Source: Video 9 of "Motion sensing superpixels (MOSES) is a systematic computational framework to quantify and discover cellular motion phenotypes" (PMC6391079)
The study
The authors develop MOSES, software that divides a video into small regions (superpixels), follows each by optical flow and links neighbours into a mesh. They test it on their own co-culture videos and on published movies.

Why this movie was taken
It reanalyses Supp. Movies 3 (top block) and 7 (bottom block) of Malinverno et al. (2017), showing monolayers of human MCF-10A epithelial cells. In each block the upper row is control (Ctrl) and the lower row is RAB5A-expressing cells; expression is doxycycline-inducible, with the drug added at 4 h in Movie 3. Left column: greyscale movie. Middle: the same movie with red lines, apparently the superpixel tracks. Right: superpixels coloured by cluster, grouped automatically by mesh strain curve (how distances to neighbours change over time). Colours are arbitrary and do not match between videos. Printed clocks run from 00:00 to 42:30 h (top) and 11:55 h (bottom). Scale bars 100 µm.

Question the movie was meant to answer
How do the cells move in control and RAB5A monolayers, and how do the superpixels group by their motion?

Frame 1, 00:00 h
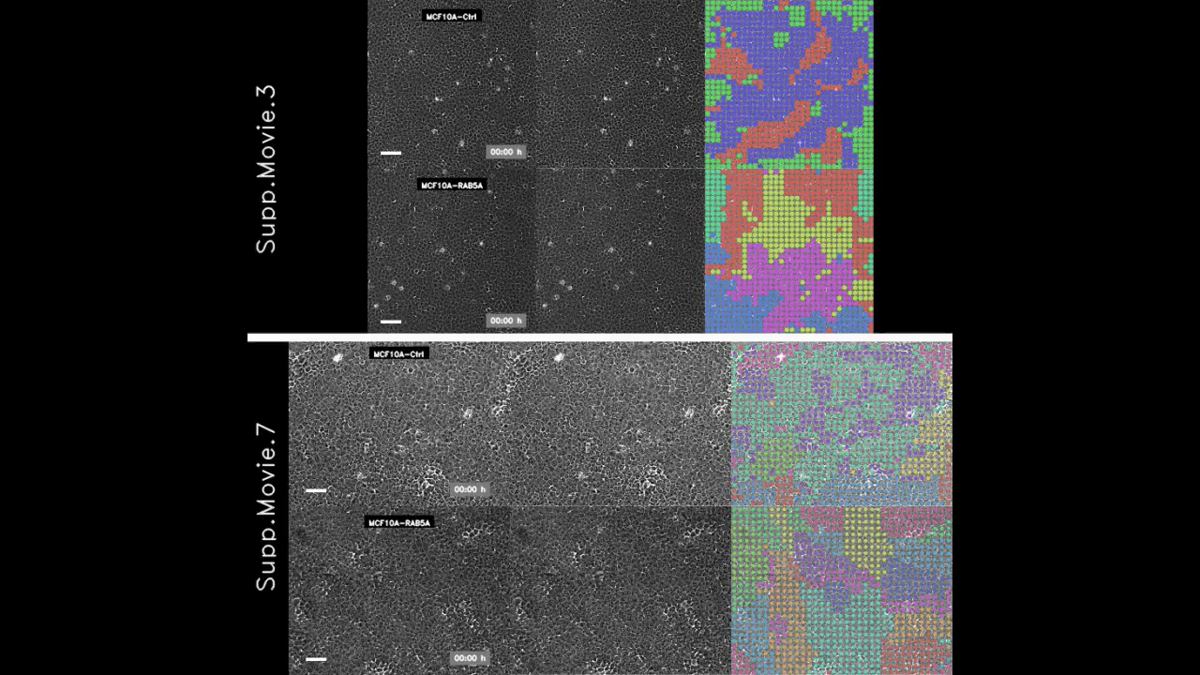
The MCF-10A cells, a non-tumorigenic human breast epithelial line, form a continuous sheet in which each cell is tied to its neighbours by E-cadherin junctions linked to contractile actomyosin. A cell can move only if its neighbours yield or travel with it, and in other work, crowding and maturing junctions jam such sheets almost to a standstill. RAB5A is a GTPase that controls entry into early endosomes. In the original study, raising it sped up endocytosis, including turnover of junctional E-cadherin, and promoted protrusions, so jammed cells began to flow together. The experiment asks whether RAB5A turns local jostling into coordinated streaming.

At the start, all four sheets are confluent, with small, closely packed polygonal cells and no open wound. In the upper block, doxycycline comes only at 4 h, so the matching look of control and RAB5A sheets is expected. The scattered bright, rounded cells are probably dividing or dying and being extruded. In the lower block, patches of cells with brighter borders suggest local differences in packing or height.

No motion can be judged yet. The cluster maps presumably summarise whole movies, so the broad contiguous domains in the RAB5A sheets hint at later regional motion, not present behaviour.

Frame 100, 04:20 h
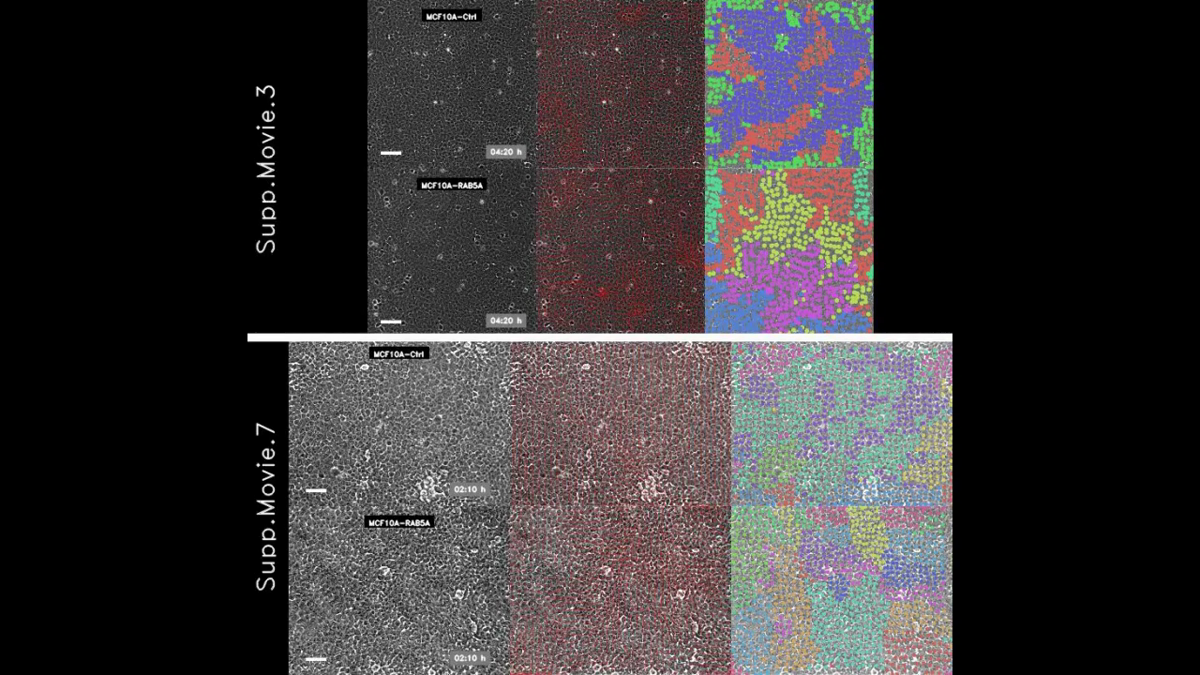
The lower-block RAB5A monolayer has begun to flow as a collective, while the upper-block sheets still show only baseline jostling. In the upper block, doxycycline has been present for about 20 minutes, too short for transcription and translation to have built up much RAB5A. Control and RAB5A cells both move at only a few µm/h with little shared direction. Any greater disorder among the RAB5A superpixels should not yet be credited to the protein. Individual rounded cells appear and disappear, as in division, although extrusion is also possible.

In the lower block, RAB5A cells jostle without net travel for the first hour, then neighbours take up one heading and the sheet advances about 30 µm by 02:10 h. One flank moves more than twice as fast as the other, so cells must be sliding or deforming past each other while the domains stay contiguous. The lower control field shifts about 40 µm, mostly between 00:55 and 01:20, with every region moving by the same amount, including the bright-bordered patch. Such rigid movement points to stage displacement, not migration. The bright-bordered RAB5A patches become less distinct, but a sheet-wide contrast rise makes this weak evidence for altered junctions or cell height.

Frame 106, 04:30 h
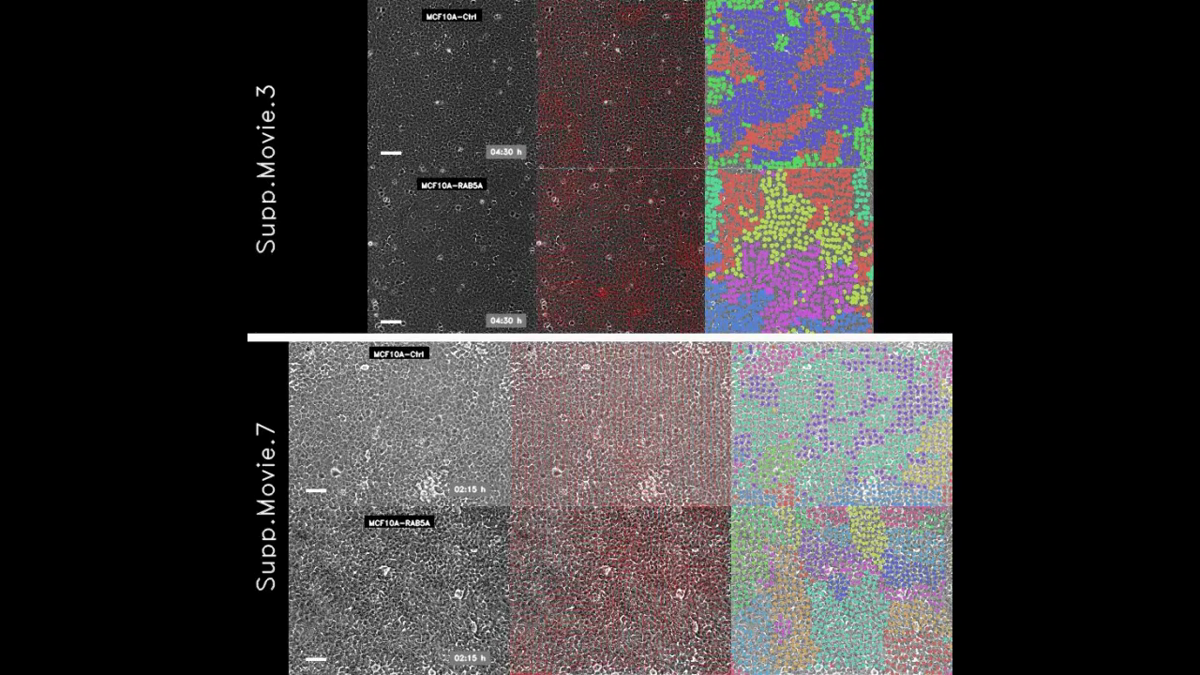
None of the four sheets visibly reorganises over this interval, only 10 minutes in the upper block and 5 in the lower. Cells stay confluent, the scattered rounded cells keep their positions, and the superpixel domains hold their shapes. Junction-coupled MCF-10A cells would be expected to shift only a small fraction of a cell length in this time, since each move requires neighbours to yield. In the upper block, control and RAB5A cells alike move by only about 1 µm. RAB5A cells have had doxycycline for about 30 minutes, probably still too short for enough new protein to accelerate endocytosis and make the sheet fluid.

The lower control sheet brightens abruptly and uniformly while its bright-bordered patch stays in place, which points to illumination or focus rather than a cell response. Lower RAB5A cells edge forward by only 1–2 µm. That is consistent with the slow streaming already under way, but 5 minutes is too short to show whether it is speeding up.

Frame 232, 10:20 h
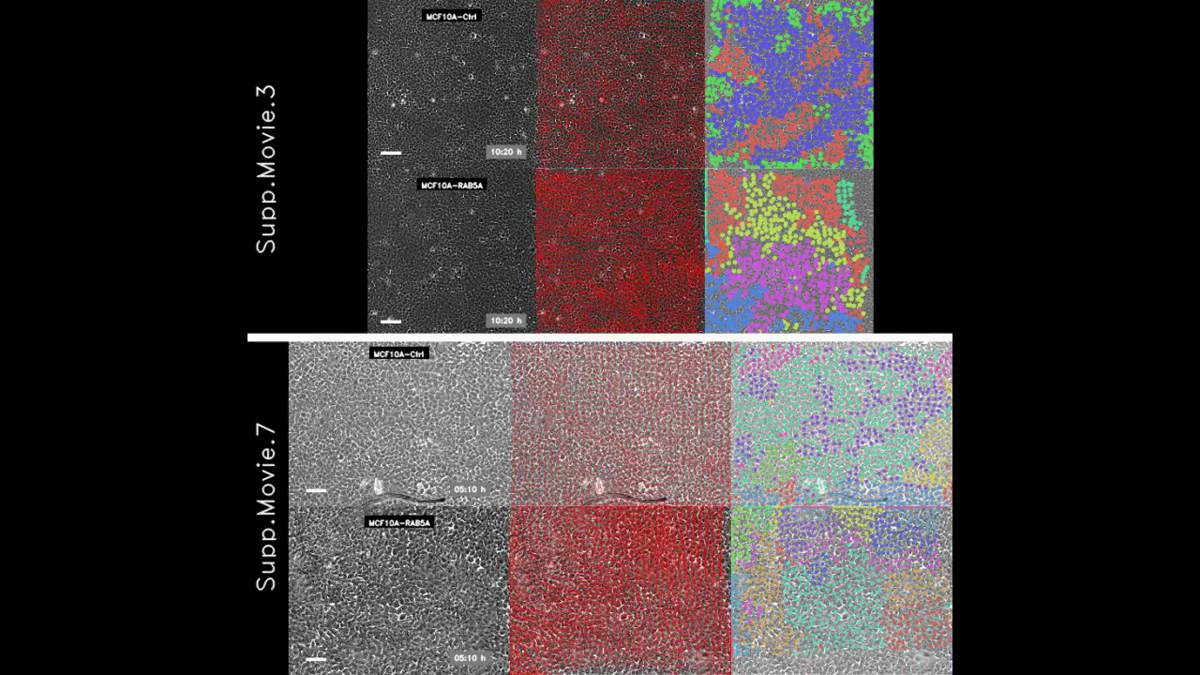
The RAB5A monolayers now flow as continuous sheets, while control cells mostly move locally. In the upper block, RAB5A cells begin shifting together roughly 2 h after doxycycline and soon travel at about 15 µm/h. Their superpixel domains pile up at one border and leave an uneven strip of untracked, newly entered cells at the opposite one, while control domains keep their shape and place despite lengthening tracks. That delay fits new RAB5A being made. In other work, RAB5A leaves total E-cadherin unchanged but speeds its turnover (PMC12442610), and drives lamellipodia through internalised EGFR, ERK and WAVE2 (PMC10156599); both could let neighbours pull one another along.

In the lower block, RAB5A cells accelerate from about 35 to nearly 80 µm/h and turn as they do so. Their domains travel many cell lengths in about 3 h yet stay contiguous, so cells apparently keep their junctions while yielding to one another. The uneven displacement between regions, and the lower control's lack of net movement, argue against stage drift. The control's bright-bordered patch fades, perhaps as cells flatten or spread, although the brightening at the end distorts contrast.

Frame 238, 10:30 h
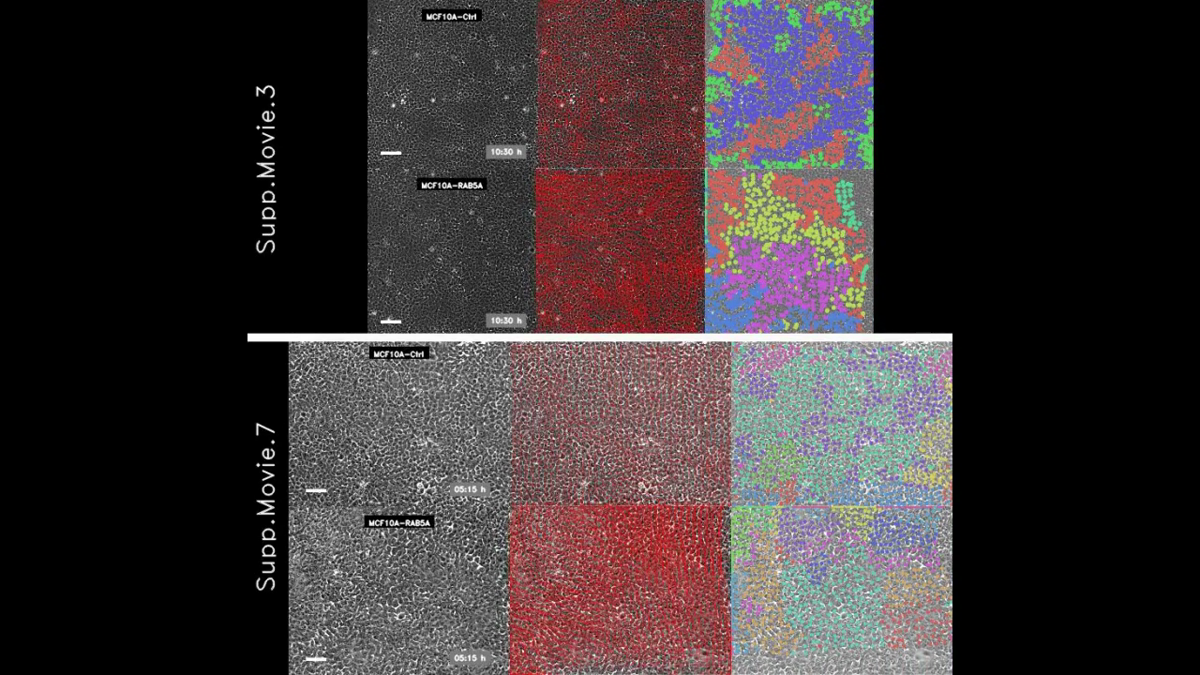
The RAB5A sheets keep streaming through this short interval, 10 minutes in the upper block and 5 in the lower. Lower RAB5A cells advance about 6 µm, a fraction of a cell length but the amount expected at nearly 80 µm/h, and upper RAB5A cells shift about 2 µm. Neither is obvious by eye, and the domains and the untracked strip behind them keep their shapes. The flow is therefore steady, cumulative travel rather than sudden surges. Control cells move by no more than 1–2 µm.

In the upper block, bright borders around small groups of RAB5A cells dim within one time step, and some bright spots in the control fade too. Because both sheets change at once, focus is likelier than junction remodelling, though single rounded cells could be finishing division.

In the lower control, a fibre-like object and the haze vanish together, so drifting debris probably disturbed the optics. A small bright-bordered cluster remains with contrast restored, so my suggestion that this patch was flattening remains unproven.

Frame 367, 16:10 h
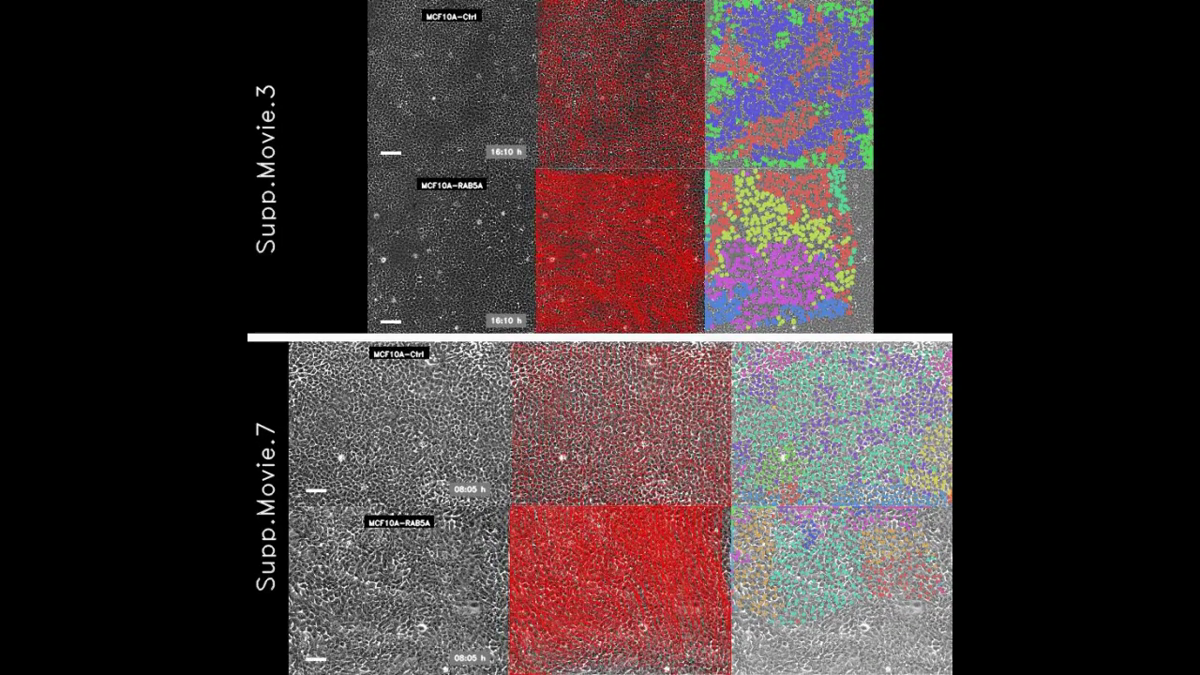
The RAB5A monolayers keep streaming as connected sheets, while the controls mostly jostle in place. In the lower block, RAB5A cells travel more than ten cell lengths in one shared direction, about 215 µm in under 3 h, or roughly 75 µm/h. The centre lags at first while both flanks advance faster, then the regions even out. The domains stay contiguous as they shear past each other, so the cells probably yield at their junctions without separating. In other work, this is attributed to RAB5A-driven endocytosis and E-cadherin turnover, with protrusions aligning neighbours; neither process is visible here.

Upper-block RAB5A cells move more slowly and lose speed, from about 15 µm/h to only a few µm/h in the last hour, with regions no longer sharing one heading. Their first wave of flow is thus fading. The strips at the trailing border are not wounds: they hold confluent cells that entered the field after tracking began.

Upper control cells shift by only a few micrometres, which argues against a shared stage drift. Lower control cells hold their places until a uniform shift begins just before the end. A bright, rounded cell there is probably dividing or being extruded.

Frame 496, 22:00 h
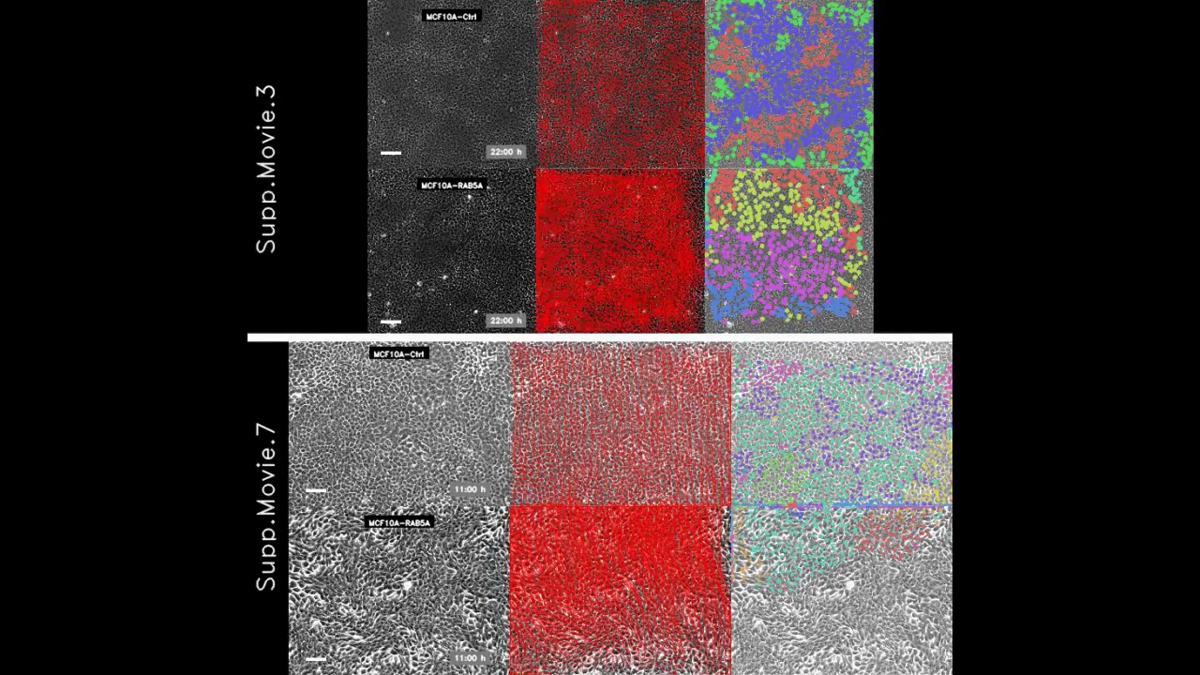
The RAB5A monolayers are both flowing, and the upper one is speeding up along a new course. At 16:20 h both upper fields jump sideways by about 150 µm in one step, with new brightness and focus, so the dish or stage was repositioned. The superpixels did not follow this jump: they now sit on different cells, and their domains no longer mark the original neighbours. After it, upper RAB5A cells do not stall. They turn roughly at right angles to their first heading and accelerate from about 7 to nearly 20 µm/h, while control cells stay almost fixed. Linked cells have probably reoriented together. The superpixels spread apart in places, but after the jump this is weak evidence for neighbour exchange.

In the lower block, RAB5A cells keep streaming as a contiguous raft at roughly 70 µm/h, with one flank lagging, and several domains have nearly left the field. Many of these cells now look elongated and locally aligned, while control cells stay compactly polygonal. Their long axes lie mostly across the flow, so stretching along it is unlikely; a contrast rise may exaggerate their borders. Lower controls shift about 60 µm within 50 minutes, uniformly and against the RAB5A direction, so stage displacement is likelier than streaming.

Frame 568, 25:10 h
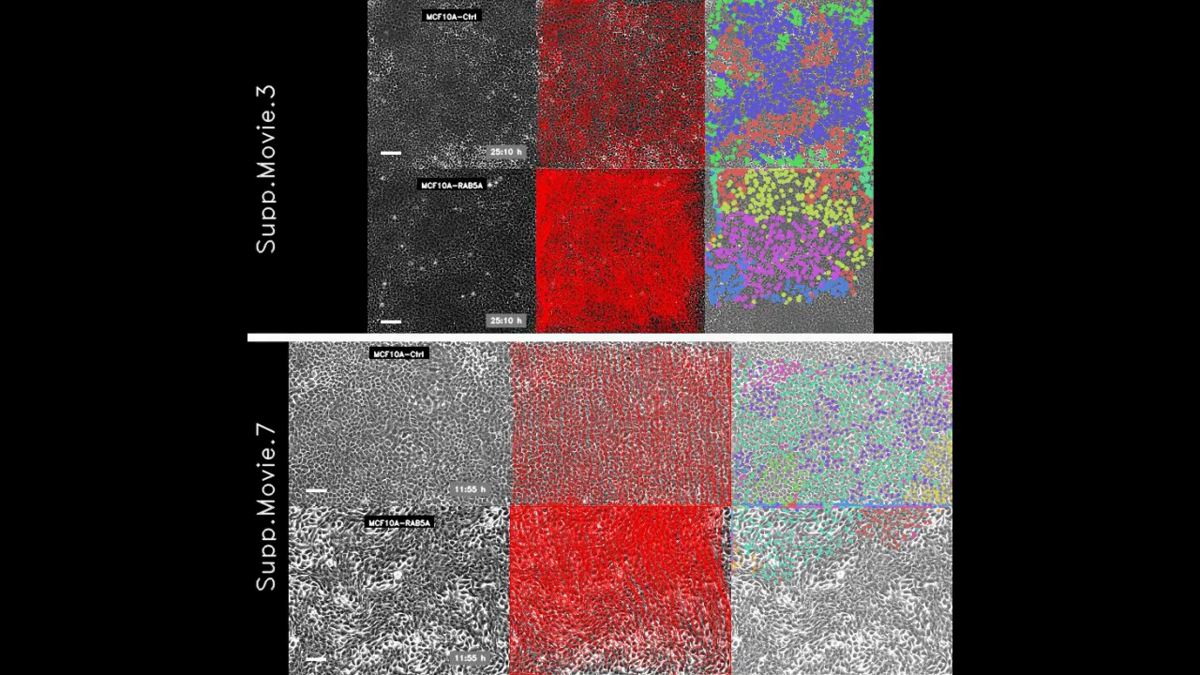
The upper-block RAB5A monolayer keeps flowing along the heading it took up after 16 h, and faster still. Its cells travel about 70–75 µm in 3 h, near 25 µm/h, and untracked cells fill a confluent strip behind them. The upper part also slides sideways while the lower part slides the opposite way, so the sheet shears or gently swirls as it advances. Linked cells are probably steering one another, with RAB5A keeping junctions yielding. Such unequal motion cannot come from stage drift alone, and control cells show no matching movement. Rounded cells come and go within the sheet.

Upper control domains stay put, yet from about 23:30 bright-bordered cells gradually accumulate in patches near the sheet's edges. Local crowding, rounding or height changes are plausible, as is uneven focus.

In the lower block, RAB5A cells travel about 60 µm further while control cells hardly move. That recording ends at 11:55 h and its last image is held, so the later stillness is not cell arrest.

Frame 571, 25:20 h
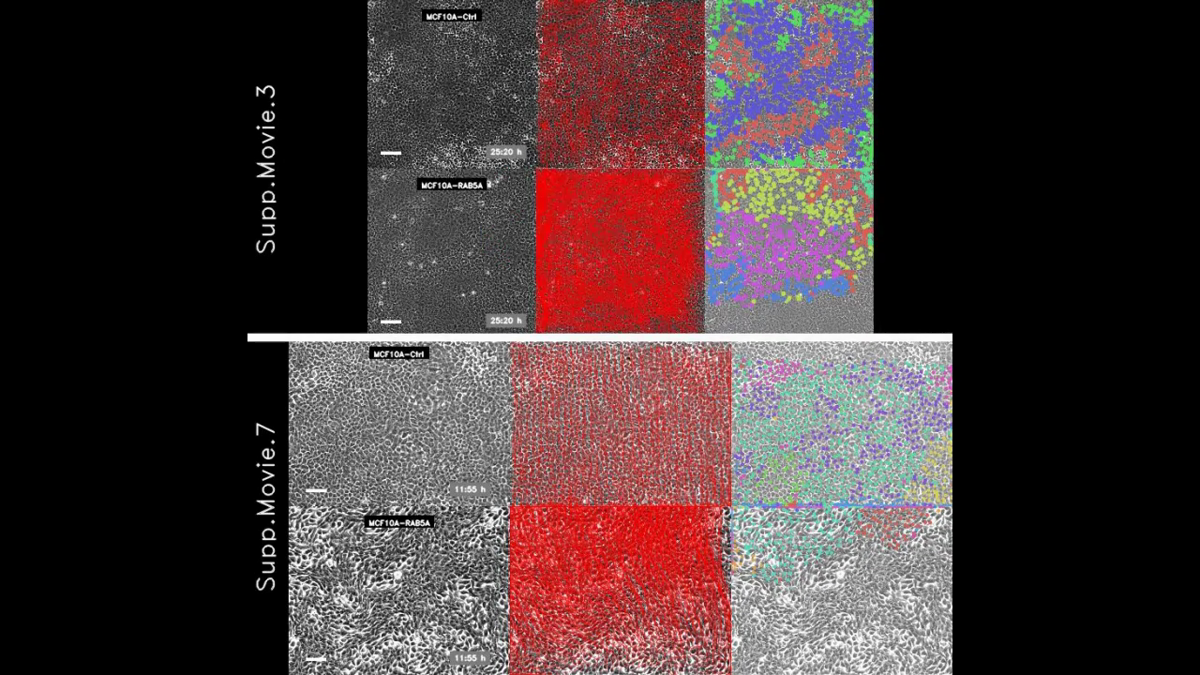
The upper RAB5A monolayer advances by about 4–5 µm in these 10 minutes, less than a cell diameter but just what its recent pace of roughly 25 µm/h predicts. The linked cells are therefore still streaming, although the step is too small to catch by eye: the domains, the confluent strip of untracked cells behind them and the arrangement of the bright, rounded cells all hold their shape. The control field shifts rigidly by about 3 µm the opposite way, which looks like a small stage step.

The whole RAB5A sheet turns paler and its cell borders lose contrast within one time step, while the control above does not change to match. Junction or cell-height remodelling would hardly occur so uniformly and so quickly, so focus or illumination at that position is the likelier cause. A couple of rounded cells fade at the same moment, which therefore cannot be read as completed division or extrusion.

Upper control cells keep their bright-bordered patches. The lower recordings remain held at 11:55 h and add nothing new.

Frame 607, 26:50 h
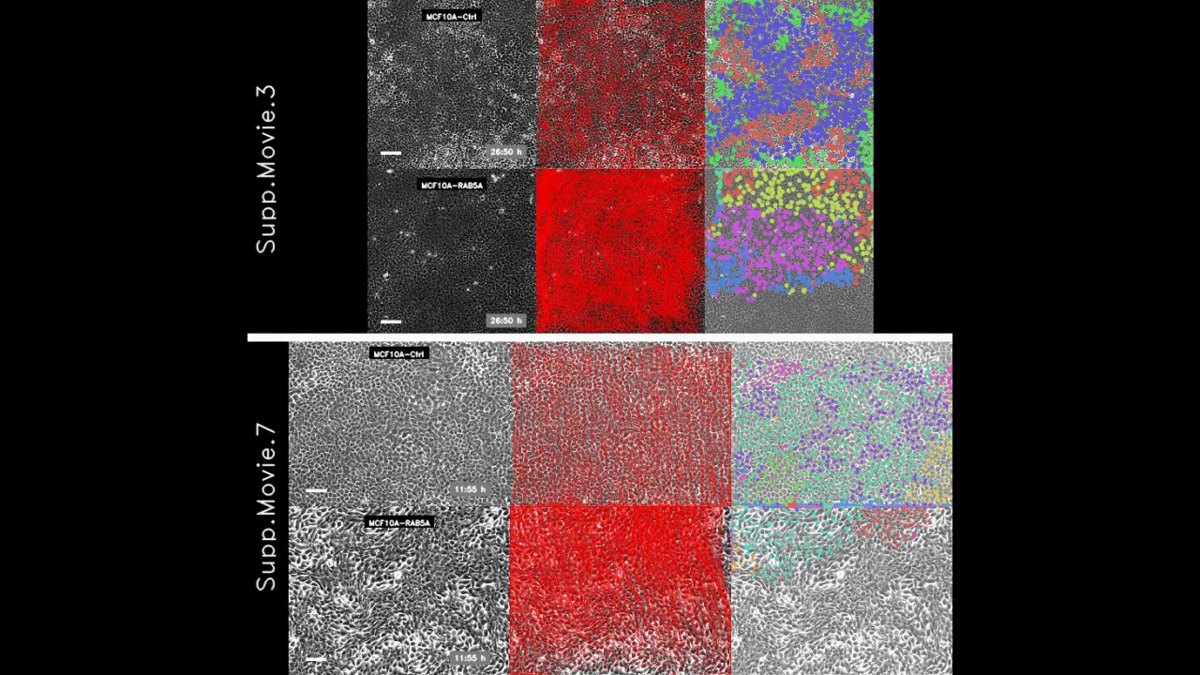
The upper-block RAB5A monolayer keeps flowing in the direction it adopted after its turn. Its domains and several bright, rounded cells advance together by roughly 30–40 µm in 90 minutes, and the confluent strip of untracked cells behind them widens. That matches the earlier pace of about 25 µm/h. The domains stay contiguous and keep their order. Part of the sheet also shifts sideways, opening a narrow untracked strip at one flank while cells farther back still reach that edge. This uneven motion fits linked cells yielding to one another better than rigid stage drift, though drift may contribute.

The paleness of the RAB5A sheet reverses around 26:00, and cell borders sharpen within a time step or so, which supports focus or illumination over junction remodelling.

Control domains hold their places. Bright-bordered control cells look more widespread, perhaps through crowding or height changes, but a contrast shift could also exaggerate this. The lower recordings remain held at 11:55 h.

